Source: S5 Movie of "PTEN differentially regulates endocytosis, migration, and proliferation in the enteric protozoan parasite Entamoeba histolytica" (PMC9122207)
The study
The authors tag the amoeba's main PTEN, EhPTEN1, with GFP, and also overexpress or silence it, to examine its location and its role in the uptake of cells and fluid, in movement and in growth. Trophozoites are filmed alone or with live or pre-killed Chinese hamster ovary (CHO) cells.

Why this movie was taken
It is the control for the phagocytosis film of GFP-EhPTEN1. The trophozoites here (HM-1:IMSS cl6 strain) are mock transformants expressing GFP alone, without EhPTEN1 (green); expression level varies from cell to cell. The pre-killed CHO cells were stained beforehand with CellTracker Orange (shown red). They are together on a glass-bottom dish under a coverslip, filmed live on a Zeiss LSM780 confocal microscope with a 63× oil objective. Single panel, both colours overlaid. Scale bar 10 µm. The frame interval is not stated and no clock is printed. The file was identified from its caption and file order; the frames carry no strain label.

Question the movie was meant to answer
How is GFP alone distributed inside the amoebae while they are with killed CHO cells, and does that distribution change during phagocytosis?

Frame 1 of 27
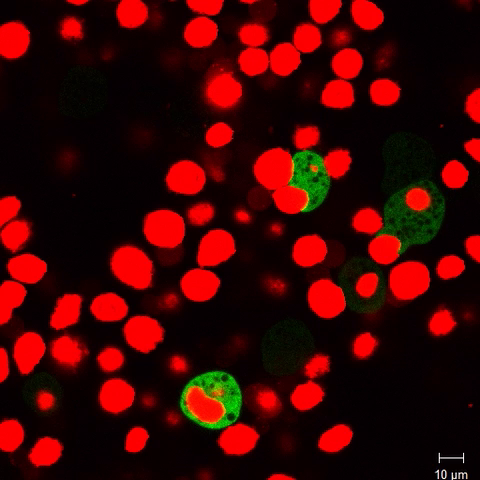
Entamoeba histolytica trophozoites are professional phagocytes. From other work, the amoeba binds prey largely through its Gal/GalNAc lectin, PtdIns(3,4,5)P3 and PtdIns3P gather on the phagocytic cup [PMC6563779], and actin pushes the cup around the target until it seals into a phagosome. EhPTEN1, a lipid phosphatase, could act on those phosphoinositides, so this control asks where GFP goes without it. GFP alone has no known membrane-binding partner here and should simply report where cytosol is, including any cytosol pushed into a cup.

The amoebae are already feeding on the killed, CellTracker-loaded CHO cells. One strongly expressing trophozoite holds a large, kidney-shaped CHO body within its cytoplasm, while another presses against two CHO cells, its cytoplasm curving around about two fifths of the lower one's outline. A moderately expressing amoeba contains a rounded CHO body and extends a lobe that already borders nearly half of a second cell, so it is probably starting another meal; one optical section cannot prove that a cup is open or closed.

GFP fills the cytoplasm fairly evenly and is excluded from many small round vacuoles, typical of this endocytically active amoeba. The strongly expressing amoeba shows no clear enrichment at its contacts. The lobed amoeba's two thin lips are about 20% brighter than its body, probably because they hold few vacuoles. Thin rims on prey are not good evidence of recruitment, since CHO cells far from any amoeba carry a faint outline too. Fainter amoebae show the same diffuse pattern, consistent with lower expression, though focal depth may contribute.

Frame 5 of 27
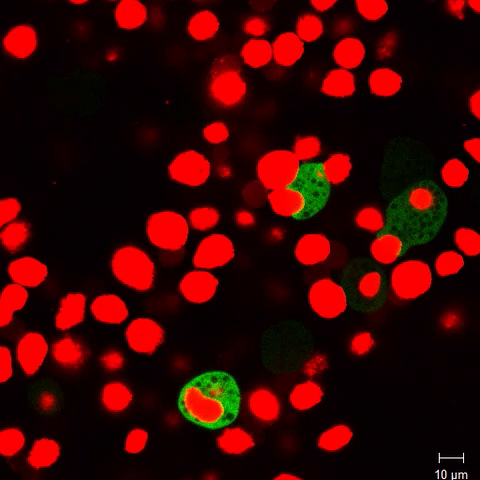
The strongly expressing trophozoite held between two CHO cells is remodelling around its prey, the clearest activity here. Its body shifts gradually a few micrometres toward the lower CHO cell, and cytoplasm pushes into the cleft between the two, so its edge now follows the lower cell's upper side as well as its flank. This looks like a phagocytic cup extending, probably driven by actin, but the prey still protrudes and no closure is visible; the CHO cells shift slightly too, so passive repositioning may contribute. The small CHO-derived inclusion and the vacuoles move within the cytoplasm, consistent with streaming.

GFP fills the advancing edge about as brightly as the rest of the cytoplasm, so cup growth alone does not concentrate it. The moderately expressing amoeba keeps its lobe against its second CHO cell without clear progress, and the amoeba holding the kidney-shaped body keeps it largely unchanged, with no sign of digestion over this interval.

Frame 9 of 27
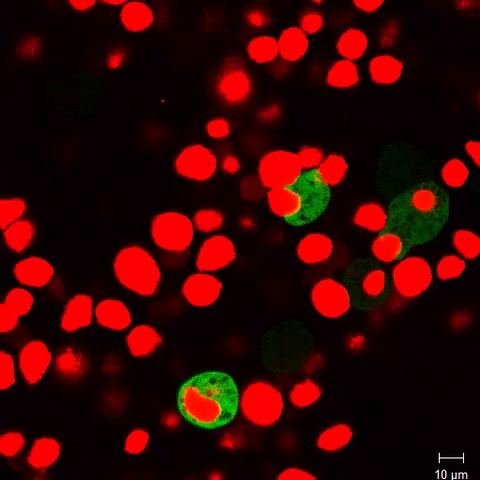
The strongly expressing trophozoite keeps working its cup around the lower prey, slowly. Its lower lip moves roughly 2 µm further under the prey, so GFP-filled cytoplasm now borders nearly half of the prey's outline, but the outer side stays uncovered. The whole body slides about 3 µm past a prey that hardly moves, so cup extension and body movement cannot be cleanly separated. Meanwhile, the two small CHO cells at its opposite end move closer to the large neighbour, one by about 4 µm in the opposite direction to the drift of nearby free CHO cells. Adhesion to the amoeba, with cortical contraction pulling on them, would probably explain this; crowding could too.

GFP remains diffuse and vacuole-excluded in this amoeba, with no lasting enrichment at its cup, consistent with freely diffusing cytosol. The other feeding amoebae retain their prey bodies without clear digestion, and the lobed amoeba has barely advanced. A faint amoeba and nearby CHO cells fade together as they leave the optical section, so their loss is not evidence of uptake or digestion.

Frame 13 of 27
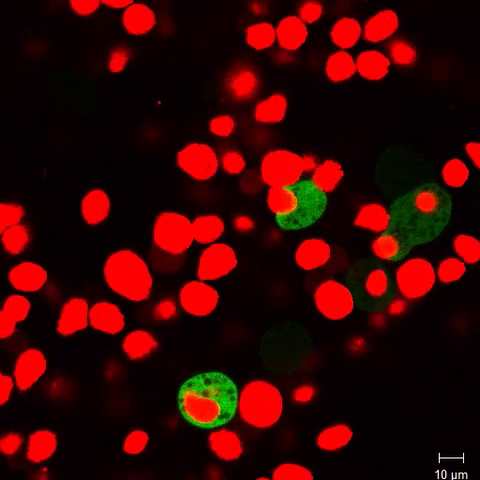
The strongly expressing trophozoite continues engulfing its lower prey at much the same slow pace. Its lower lip advances about 3 µm beneath the prey, and cytoplasm now borders just over half of the prey's outline. The body as a whole moves about 4 µm the same way, its rear drawing in behind it, while the prey shifts only about 1 µm. The amoeba is therefore probably crawling around its prey as much as extending a separate lip; actin-driven protrusion in front and contraction behind could both serve. The prey's outer side stays uncovered, so the cup remains open in this plane. One small CHO cell at the amoeba's far end follows the body by a few micrometres, which supports adhesion.

GFP fills the advancing lip at within about 10% of the rest of the cytoplasm, with no clear enrichment. The blended inner rim of the prey probably reflects overlap in depth.

The lobed amoeba borders more of its second CHO cell, rising from about half to nearly two thirds of the outline, but prey and internal body both look smaller, so a focal change within this amoeba may contribute. Its leading lip is roughly 30% brighter in GFP than its body, perhaps because vacuoles are left behind. The amoeba with the kidney-shaped body retains it as its vacuoles rearrange, though one arm of the body starts to shorten.

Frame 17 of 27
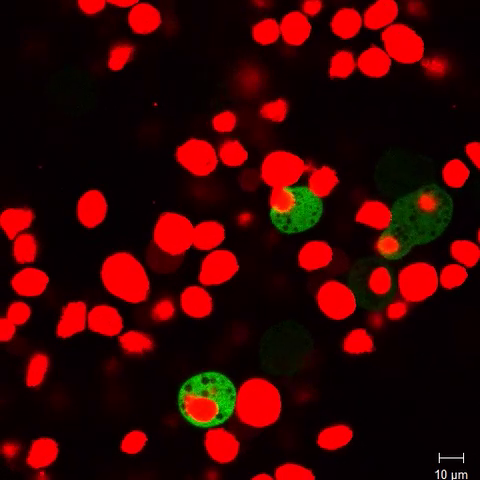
The strongly expressing trophozoite carries its cup further around the lower CHO prey, and faster than before. The lower lip, which had underlain the prey, now turns up onto its outer flank and cytoplasm borders nearly two thirds of the prey's outline, while the body slides about 3 µm and the prey stays nearly in place. Lip growth, presumably driven by actin, and body movement probably both contribute. The prey's upper side still abuts the large CHO neighbour, so no closure is visible. The small CHO cell at the amoeba's far end again follows the body by about 3 µm, further supporting adhesion.

GFP fills the curling lip about as evenly as the cell body, so cytosol enters the cup without concentrating there. In the lobed amoeba the lips stay about 15–20% brighter than its vacuole-filled body.

The lobed amoeba's second CHO cell now looks almost ringed by cytoplasm, with only a small outer gap, suggesting deeper uptake. However, its internal body also shrinks and blurs, so a change of depth within this amoeba could account for part of this. The kidney-shaped body becomes shorter and rounder in section as one arm withdraws or leaves the plane and cytoplasm with vacuoles takes its place. Its signal stays bright, so this is change of shape or orientation without clear digestion.

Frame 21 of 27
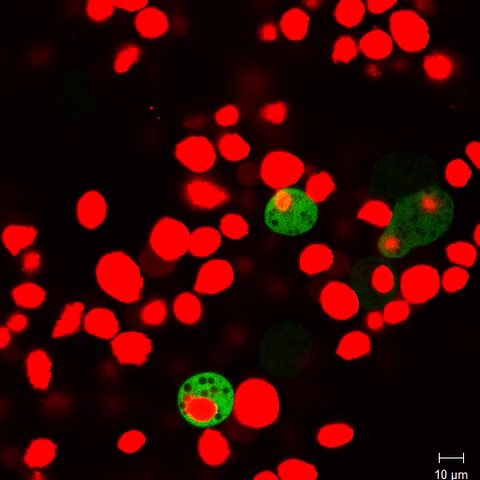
The strongly expressing trophozoite appears to finish, or nearly finish, surrounding its lower CHO prey. By the middle of this interval most of the prey's outer side is covered, with a thin strip of prey still exposed beside the large CHO neighbour; that strip then almost disappears, and the prey lies just inside the amoeba's margin, which has rounded up. The body also slides 2–3 µm toward the prey's side, so the cup was probably completed by lip extension and body movement together. The prey's section has become smaller and dimmer, while the two CHO cells still touching the amoeba keep their size. A shift of focus across the whole field is therefore unlikely, and the prey itself is probably being carried out of the optical section. Sealing of the phagosome next to the large CHO neighbour cannot be confirmed.

GFP remains diffuse around the enclosed prey; the blended rim and interior probably reflect cytoplasm overlapping it in depth rather than recruitment. The small attached CHO cell again follows the body.

The lobed amoeba's cytoplasm closes into a complete ring around its second prey in this plane by about the middle of the interval, and the prey then dims inside it. This is probably a second uptake, though its inner body fades as well. The once kidney-shaped body, now rounder, shows no clear digestion.

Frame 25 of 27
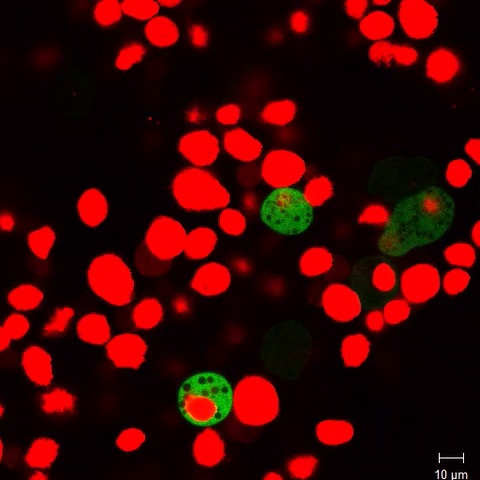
The strongly expressing trophozoite now covers its newest prey with cytoplasm at this focal level, which strengthens the case that uptake went nearly to completion. Over the interval the prey's CellTracker signal fades steadily to a small speckled patch, and vacuole-dotted, GFP-filled cytoplasm takes its place. The prey probably sank or was carried out of the optical section inside the amoeba, because the CHO cells touching the outside keep their full section. Rapid digestion is less likely: the large body in the other strongly expressing amoeba stays bright, and both bodies in the lobed amoeba fade together although one was eaten much earlier. A sealed phagosome still cannot be confirmed.

GFP over the prey is no brighter than elsewhere in the cytoplasm, with no bright patch or ring. This supports the earlier reading that the blended rims were overlap in depth, and is what freely diffusing cytosol should show.

The amoeba remains rounded and creeps only 1–2 µm, its small CHO neighbour staying against it, and no new cup is evident.

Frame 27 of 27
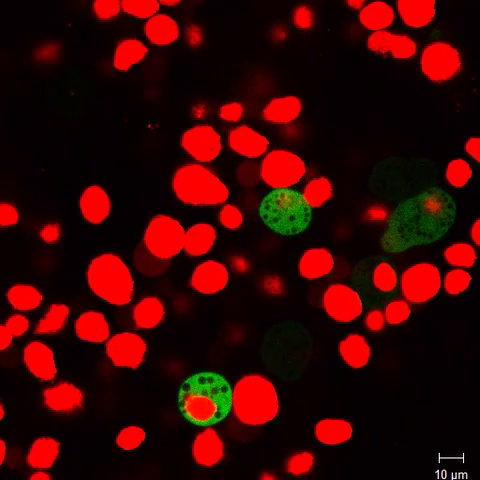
The strongly expressing trophozoite has settled after its meal: it stays rounded, moves less than 1 µm, keeps its small CHO neighbour attached and forms no new cup. Its vacuoles shift slightly, so the cytoplasm is still moving. The remaining CellTracker patch over the newest prey fades a little more, as does the patch in the lobed amoeba's tip, where GFP-filled cytoplasm now dominates. Both prey are probably leaving the optical section. Digestion is not shown, since the large, now rounded body in the other strongly expressing amoeba stays bright and almost unchanged. Some free CHO cells enlarge in section while others shrink, so they drift or tumble individually, and a uniform focal shift cannot explain every change.

GFP remains diffuse and vacuole-excluded, as it was in this amoeba during cup extension and near-complete uptake. The lobed amoeba's thin lips were modestly brighter while its cup was open, but no ring or bright zone persists around its prey. Packing of vacuole-poor cytosol into a thin lip probably explains that. A much stronger cup enrichment of GFP-EhPTEN1 could therefore not be put down to the tag or cytosol alone, but a weak one could.

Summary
*Entamoeba* trophozoites take up killed cells by adhering to them and extending a cytoplasmic cup, known from other work to involve actin and phosphoinositide signalling [PMC6563779]. Times are frame numbers because no interval is given. At frame 1 several amoebae already contained CHO bodies. The clearest uptake was by a strongly expressing amoeba touching two CHO cells. Its cytoplasm bordered about 39% of the lower prey's outline at frame 1, 44% at 5, 47% at 9, 53% at 13, 64% at 17 and 86% at 21, so engulfment was slow and steady, then sped up. The body moved with the lip, its rear drawing in behind. The prey's signal then faded through 27, probably by leaving the focal plane, while the amoeba stayed rounded and formed no new cup. A moderately expressing amoeba's lobe enclosed a second prey in this plane between about 10 and 19, less certainly because the body it already held faded too. Sealing and digestion were not shown.

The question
GFP alone is diffuse throughout the cytoplasm and excluded from vacuoles and ingested prey. In the strongly expressing amoeba this does not visibly change during uptake: lip GFP stays within about 10% of the brighter cell-body cytoplasm while the cup is open (frames 1–17), and no lasting ring appears around the prey (21–27). In the lobed amoeba the lips are about 15–30% brighter than its body while the cup is open, probably because they contain few vacuoles; the difference does not persist after closure. In one cup of the companion GFP-EhPTEN1 film, the same measure reaches about 1.4–1.65 times the body. The movie therefore rules out strong GFP enrichment in the two cups followed, but not weak enrichment: each was seen in one optical section, in compressed video. Thin rims on prey are not evidence, since free CHO cells have faint outlines as well.

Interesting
1. A small CHO cell follows the feeding amoeba for roughly 15 µm (frames 1–27) without being eaten, while the amoeba moves about 17 µm and the large neighbour only about 3 µm. Binding may not be enough to trigger uptake. I am fairly sure of attachment, less of its meaning. Galactose competition or lectin blocking, and tracking the fate of bound prey, would test this.

2. The eaten prey's section falls from about 13 to 8.5 µm across (frames 1–21), while the two CHO cells touching the amoeba keep their size. A field-wide focal shift is thus unlikely, but the prey may be squeezed, partly ingested or carried to another depth by the amoeba; the last seems most likely, with moderate confidence. Fast z-stacks with membrane and volume labels on the prey would distinguish these.

3. The kidney-shaped body shortens from about 18 to 13 µm and loses roughly a third of its section (about 153 to 105 µm²), mostly between frames 9 and 17, and nearby vacuoles look larger and sharper by 21. A body inside a fainter amoeba grows in section over the movie, so one common focal drift does not explain both. Phagosome remodelling or vacuole fusion is possible, as is rotation within the amoeba. Confidence is low to moderate; volumetric imaging with fluid-phase and acidity dyes would help.

